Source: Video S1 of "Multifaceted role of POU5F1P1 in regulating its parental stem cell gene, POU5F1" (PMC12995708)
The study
OCT4A is a transcription factor linked to pluripotency. PG1 is a highly similar human retrogene predicted to encode an OCT4A-like protein. The authors force expression of tagged versions of each protein in cultured cell lines and compare their amount, location and behaviour.

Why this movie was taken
It is one of a pair of live recordings, one for each protein fused to EGFP. This one, identified from the file order, shows human HEK293A cells transfected with an EGFP-OCT4A fusion. Green is EGFP fluorescence and reports the fusion protein; only cells that took up and express the plasmid are expected to carry it. It is overlaid on grey Gradient Contrast (transmitted light) images showing all cells. Single panel, widefield time-lapse, one image every 30 min; the file holds about 44 distinct frames. No clock is printed, and the time after transfection at the first frame is not stated. Scale bar 100 µm.

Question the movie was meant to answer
How does the EGFP-OCT4A signal behave over time in living cells, where in the cells is it, and what happens to the cells meanwhile?

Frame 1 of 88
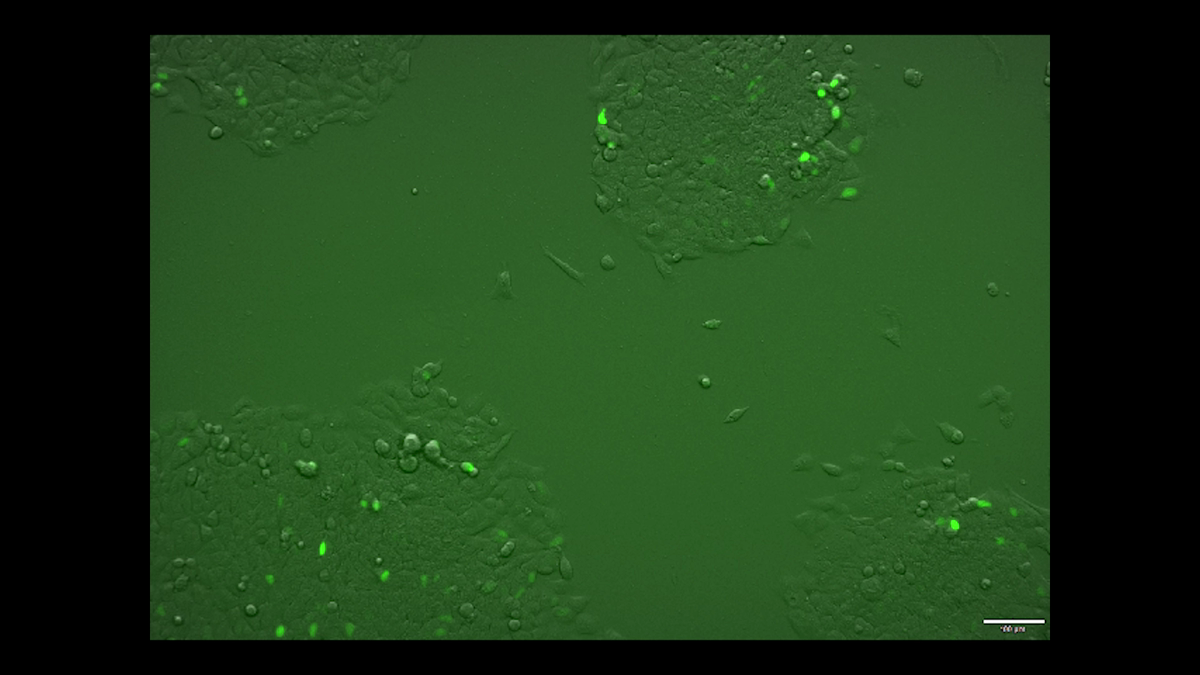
HEK293A cells are adherent human embryonic kidney cells that grow as cohesive sheets, and here they are forced to make a pluripotency factor. Each cell that takes up the plasmid transcribes it, makes EGFP-OCT4A in the cytoplasm and should import it into the nucleus, because OCT4A's DNA-binding POU region carries a nuclear localisation signal. In other work, OCT4 is also removed by ubiquitin-dependent proteasomal degradation, so a cell's brightness reflects synthesis, EGFP maturation, breakdown and dilution by division. The movie asks how that balance shifts, where the protein resides and how its carriers fare.

Expression is already under way and strongly mosaic: a minority of cells glow, from barely detectable to very bright, probably because they received different plasmid doses. The uniform haze over cell-free areas is background. In flattened cells at the edge of the upper island, the fusion fills a compact oval smaller than the cell, as expected for a nucleus, though there is no DNA stain to confirm it. Several of the brightest cells are instead rounded or clustered with rounded neighbours; they could be dividing, loosely attached or dying, and one frame cannot tell which. Most cells form flat islands separated by open substrate, where a few solitary, spindle-shaped or spread cells lack clear signal, leaving room for growth and migration.

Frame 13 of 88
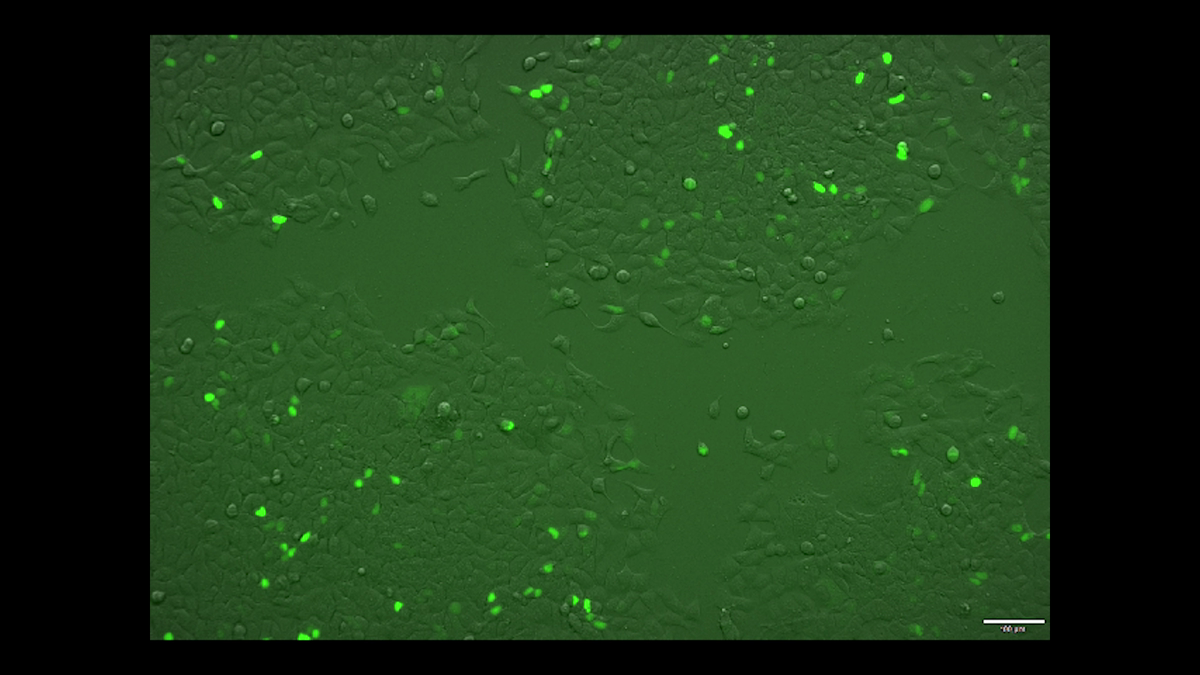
More cells now carry detectable EGFP-OCT4A, so synthesis and EGFP maturation are outpacing loss in many of them. In the upper island, dim compact ovals appear across a previously almost blank interior and then strengthen. They stay smaller than their flattened cells, supporting nuclear accumulation. Unequal brightness persists, as expected if plasmid dose differs.

Carriers are not obviously halted. One very bright nucleus near that island's outer margin is replaced by an adjacent bright pair that persists, suggesting division with both daughters inheriting protein. Another interior oval becomes a rounded, signal-filled cell in this frame, probably entering mitosis as its nuclear envelope breaks down. Many early rounded clusters have dispersed, which favours reattachment or division over death for some.

The islands also spread by roughly a cell-island margin of 100 µm, narrowing the gaps and overtaking solitary cells. That is fast for about 3 h, so migration and flattening probably contribute more than proliferation. Labelled and unlabelled cells both occupy the front.

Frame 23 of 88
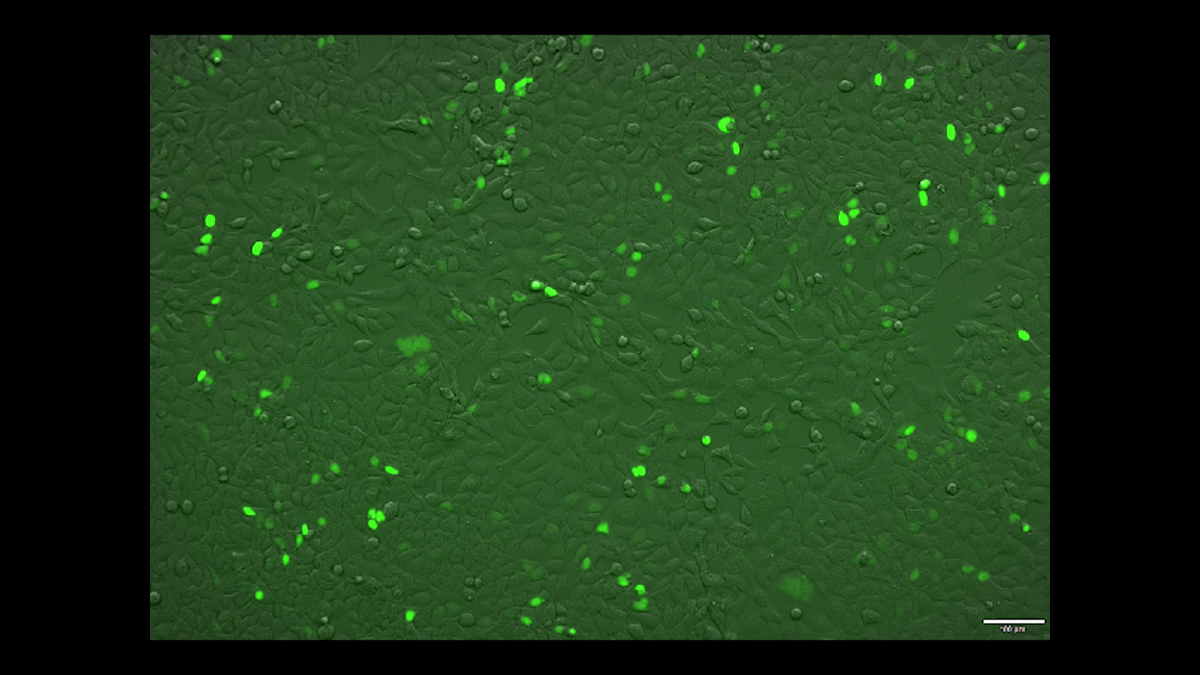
The islands merge into a nearly continuous sheet over these roughly 2.5 h, covering the bare eighth of the field that remained and leaving only small openings. Both margins advance, with elongated cells reaching across the gap before others flatten in behind. Closing gaps of 150 µm or more this quickly again points mainly to migration and spreading, because most cells could not have completed a cycle; loss of contact at a free edge probably drives it.

EGFP-OCT4A stays in compact, nucleus-sized ovals as its cells move. Detectable carriers keep increasing, from about 100 to roughly 150, so expression is probably still switching on, although cells entering the field may add some. The rounded carrier in the upper sheet completes mitosis: it pinches in two at 4 h and leaves two adjacent daughters by 4.5 h, both carrying the protein.

Two dim, unusually broad signal patches persist, one lobed, probably marking large polyploid or multinucleate cells. Separately, a giant cell without clear signal retracts into a sphere about 45 µm across at 4.5 h, turns into a knot of blebs, and is flattening again in the same place as a lumpy cell by this frame. That recovery fits an abnormal or failed mitosis better than death. Rounded cells include many without signal, so rounding is not specific to carriers.

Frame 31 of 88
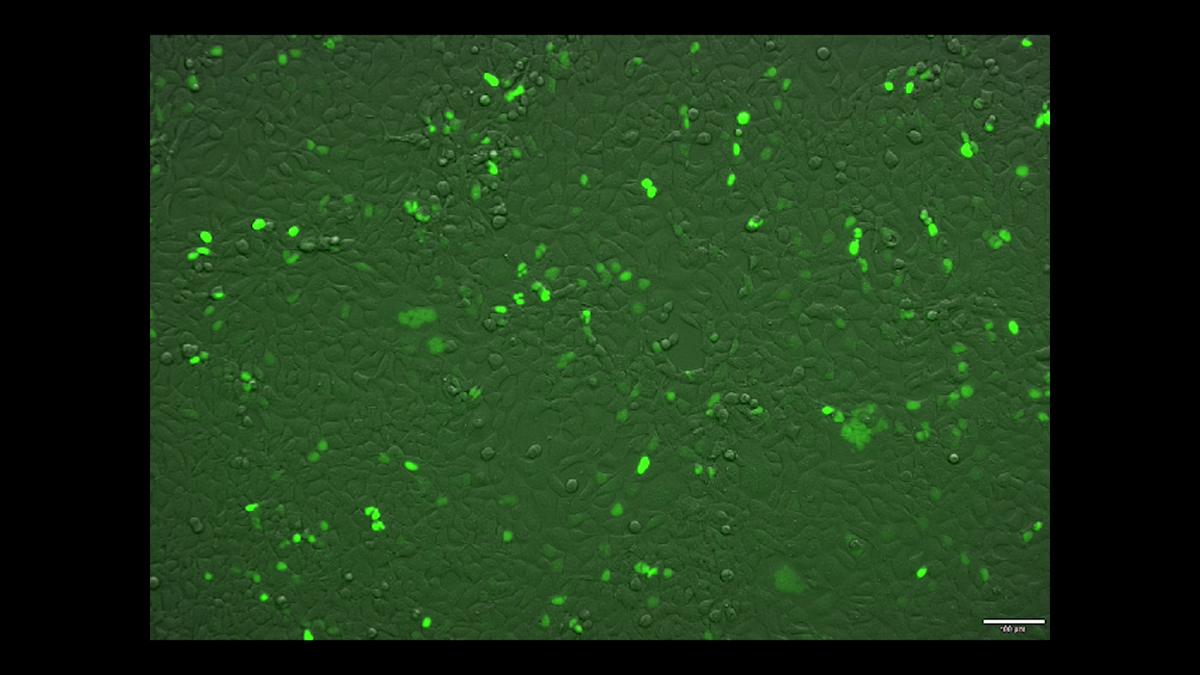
The sheet comes close to sealing over about 2 h. Many elongated bridging cells give way to a more cobblestone packing, as expected when cell contact limits further spreading, but one gap roughly 70 µm wide has opened along the old seam beside rounding cells and is not yet covered. Rounded cells, many without signal, gather in strings and clusters along the seams. They may be dividing, crowded or dying.

EGFP-OCT4A is still accumulating in some carriers. The two daughters of the division in the upper sheet, modest at first, brighten in parallel until both are very bright, as expected if each inherited plasmid as well as protein. Other carriers remain faint.

The giant that had rounded and respread is probably part of a third giant signal patch. A raised oval about 60 µm long re-forms in its place at 6.5 h beside a weak patch; weak signal then appears in the oval, and within an hour the two become one lobed cluster about 60 µm across. In other work, transfected plasmid was expressed only after mitosis, when re-forming nuclear envelopes enclosed it [PMC8776997]. A failed division 2 h before the first signal could therefore have supplied both several nuclei and plasmid access. Cell fusion or a carrier spreading beneath the oval is also possible. Carriers and unlabelled giants both occur, so OCT4A need not be the cause.

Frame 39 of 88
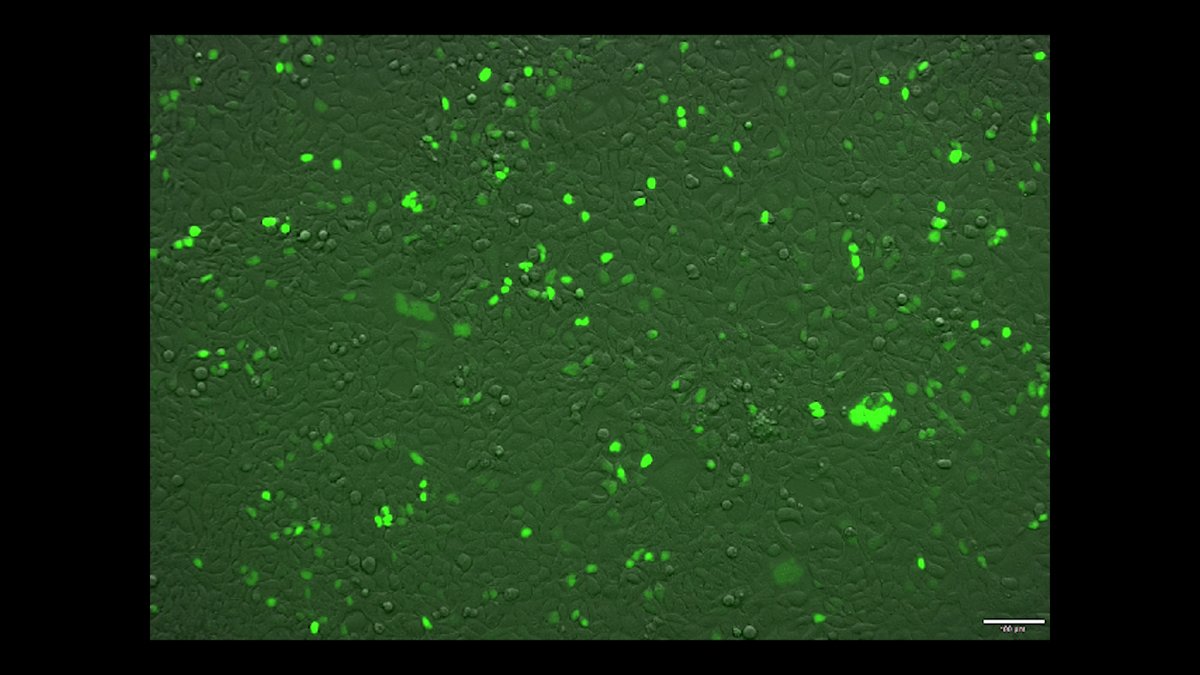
The giant lobed carrier now accumulates EGFP-OCT4A rapidly. Over about 2 h its signal climbs from modest to saturating across a broadly similar outline, so compaction alone is unlikely to explain the rise. The lobes sharpen, as expected if multiple or lobed nuclei import the fusion, and wrap around a signal-poor pocket that holds a raised, granular body. That body may be an unspread part of the giant or a cell lying on or inside it, so failed division and fusion both remain possible. The two other giant patches stay dim, so size alone does not set protein level. A small carrier beside the giant, modest at first, also brightens within about an hour to match the very bright carrier it touches.

Detectable carriers rise further, from about 180 to 230, in what is now a closed sheet. One moderately bright carrier retracts, rounds at 8.5 h and is replaced by two smaller, fainter ovals half an hour later, suggesting division with both daughters keeping protein. A separate bright sphere appears beside it at 8 h where no strong carrier had been and is gone by 9 h, so it is probably a loosely attached cell and not part of that division.

Among rounded cells along the old seam, a cluster of granular fragments with little signal appears and persists, resembling blebbing death; dying is therefore not obviously restricted to strong carriers.

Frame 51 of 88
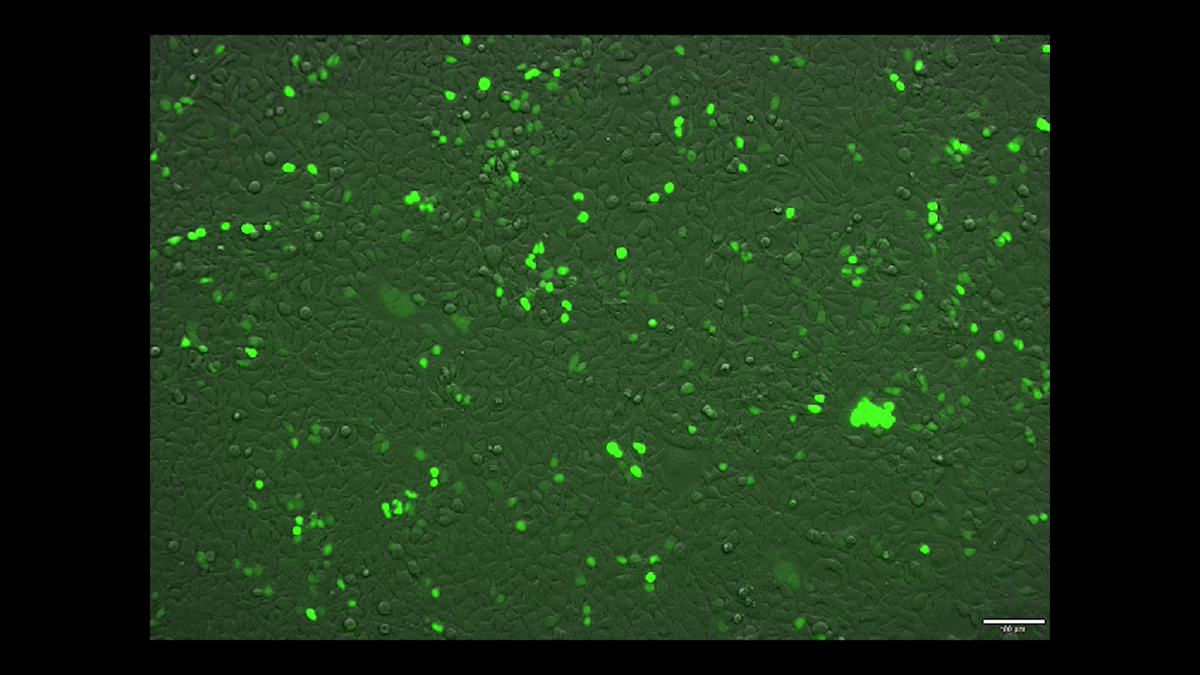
The giant carrier keeps its extreme EGFP-OCT4A load over about 3 h. The granular body in its signal-poor pocket shrinks from view and the lobes close over it, leaving one knobbly mass about 70 µm across. Multiple nuclei crowding together still fits, but saturation now hides any cytoplasmic protein or further accumulation. The dim giants show no comparable rise; the lobed one fades instead, so loss probably outpaces synthesis there.

The number of detectable carriers levels off at about 245. Among ordinary carriers, close contact can mimic division. The bright pair touching beside the giant draws slightly apart, but its members were unequal in brightness when they met, so they are more likely neighbours than sisters. A bilobed signal in the central sheet resolves into two ovals by 12 h, yet it had already been seen as two at 9 h before closing up again, which points to two mobile nuclei and not to a late stage of division. Neither pair shows an obvious loss of protein.

The granular cluster seems to round into a ball about 40 µm across, drift hundreds of micrometres across the sheet and disappear, supporting detached, dying material. Rounded cells thin out along parts of the old seams, through reattachment or loss, while the monolayer stays intact and carriers remain integrated.

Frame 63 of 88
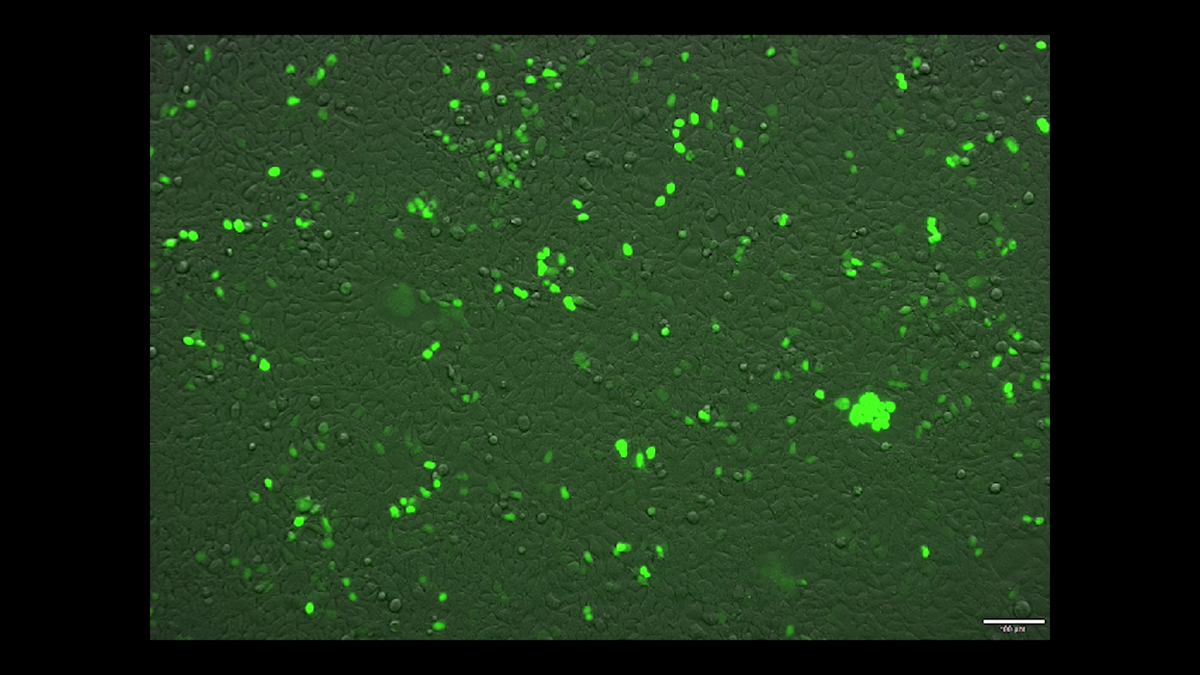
The giant carrier keeps its saturating EGFP-OCT4A load for another 3 h, while its mass reorganises into rounded lobes, several of them about the width of an ordinary carrier nucleus, and a small signal-poor gap opens between them. Several nuclei, or one deeply lobed nucleus, shifting within a shared cytoplasm would explain this. A tight cluster of bright cells is less likely, because the lobes stay together for hours. The lobed dim giant falls to less than half its signal of about 8 h, while the other loses only about a quarter; shared bleaching would not separate them, so breakdown or fading expression probably does.

Of the two carriers beside the bright giant, one stays compact and bright, while the other moves up to the giant, broadens and dims. Flattening would spread the same protein thinner, but degradation or fading expression could also contribute.

In the upper sheet, one of the brightest ordinary carriers divides. Signal spreads faintly beyond its nucleus at 13.5 h; two bright nuclei lie within weaker whole-cell signal at 14.5 to 15 h, and that weaker signal largely clears by this frame. Release as the nuclear envelope breaks down, then import into both daughters, would explain this. Another bright pair moves from about 40 to 70 µm apart, showing that carriers remain mobile at confluence. Weak signal becomes more evident among the crowded rounded cells, probably from late expression or inherited protein. The monolayer stays intact.

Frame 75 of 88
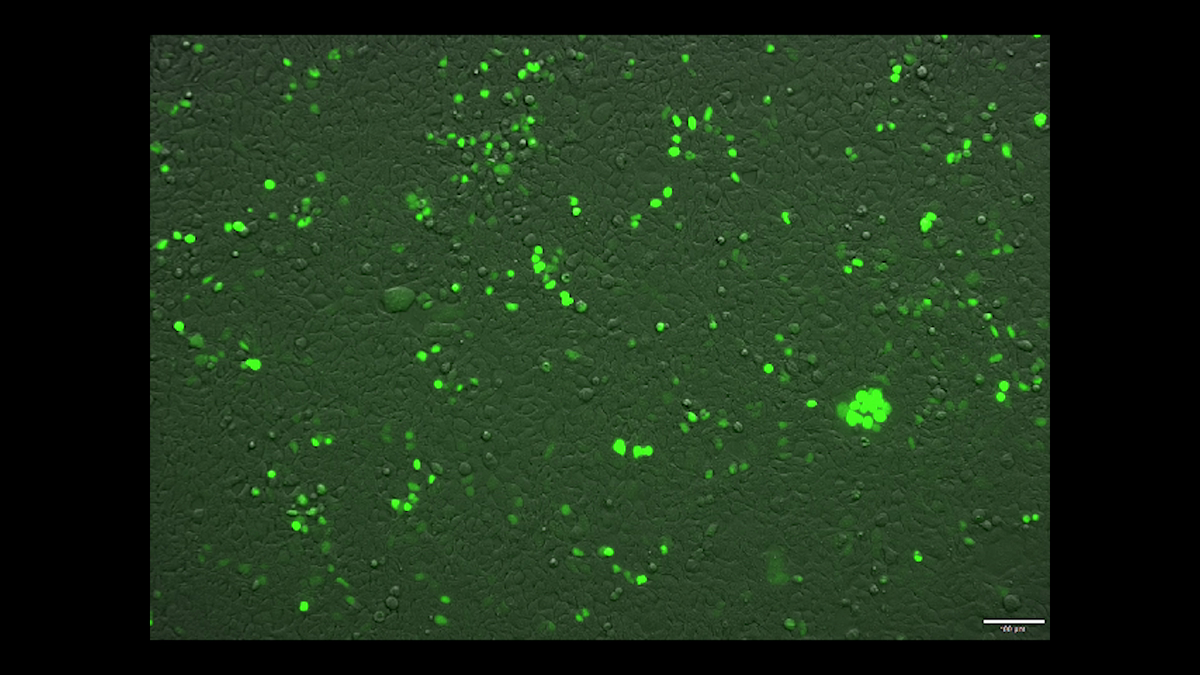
Large EGFP-OCT4A carriers behave differently over these 3 h. The bright giant's mass resolves into about eight to ten rounded, nucleus-sized lobes that stay together, supporting many nuclei over one lobed nucleus. Dimmer lobes also lie at its edges. One is the broad neighbouring carrier, which now touches the mass and keeps fading; it began as a separate cell, so overlap or fusion could have brought it here. Nuclei sharing cytoplasm often import similar amounts, which favours overlap, but the origin of the other dim lobes is unclear.

The fading dim giant, by now a flat, diffuse patch, contracts in the last hour into a sharply outlined oval about 50 µm long, with faint signal throughout. It may be entering mitosis with its nuclear envelope broken down, or detaching or dying; the other stays flat. A low load therefore does not prevent rounding.

Near the bright giant, an ordinary carrier brightens sharply at about 16 h, becomes compact and round by 17 h, and stays so for 1.5 h without dividing visibly. Mitotic delay, detachment or continued synthesis could explain this. Most other carriers keep nucleus-sized signal within the intact sheet, and their number holds steady.

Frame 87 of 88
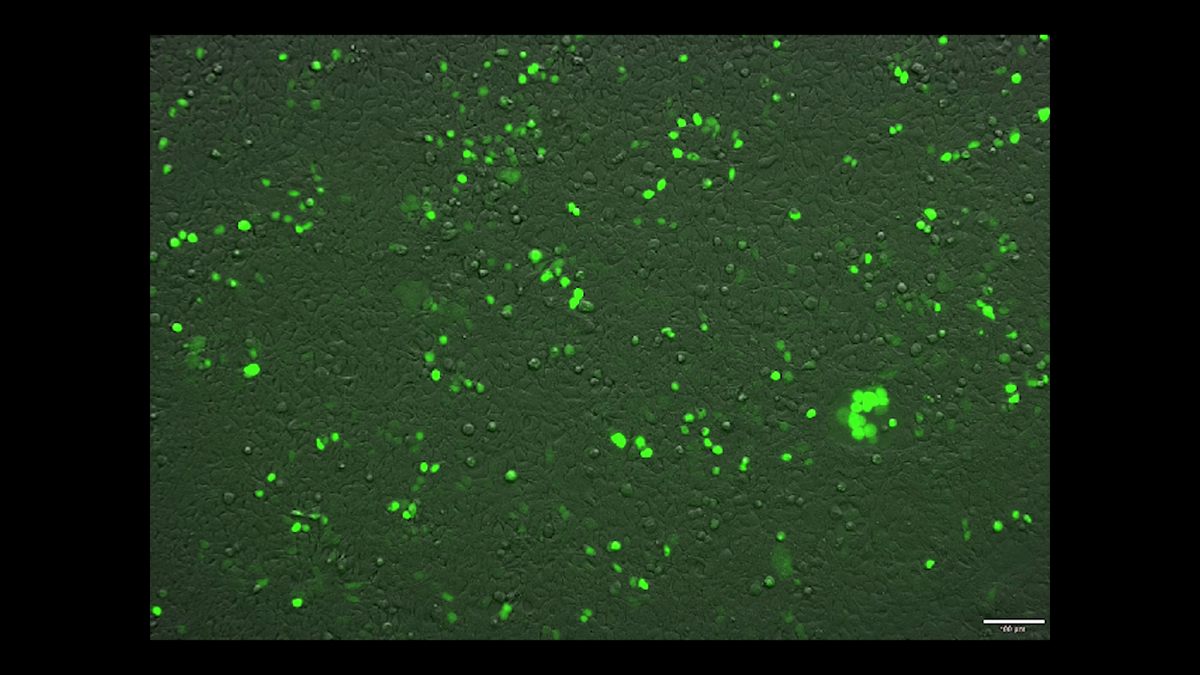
The bright giant keeps a very high EGFP-OCT4A load in most of its nucleus-sized lobes while they rearrange over these 3 h from a rosette into an open arc around a signal-poor pocket. Some lobes at one end of the arc dim below saturation, so flattening, or loss beginning to exceed synthesis, is now visible. Cytoskeletal forces probably reposition many nuclei within shared cytoplasm. A faint zone about 120 µm wide surrounds them, bordered by curved neighbouring cells, which fits one huge cell, though glare may contribute. The dim lobes lie inside this zone, so they could be nuclei of the same cell or neighbours overlapping it.

The rounded dim giant compacts further, to about 40 µm at 19 h, and within half an hour flattens again. Diffuse signal stays in the respread cell, over about 60 µm, to the end. That fits entry into and exit from mitosis without division better than detachment or death, since no daughters are resolved. By contrast, the compact ordinary carrier near the bright giant stays rounded and undivided, making normal mitosis unlikely.

Several carriers in the central lower sheet brighten, while others stay faint. EGFP-OCT4A thus remains mostly nucleus-sized to the end, without population-wide loss, in an intact monolayer.

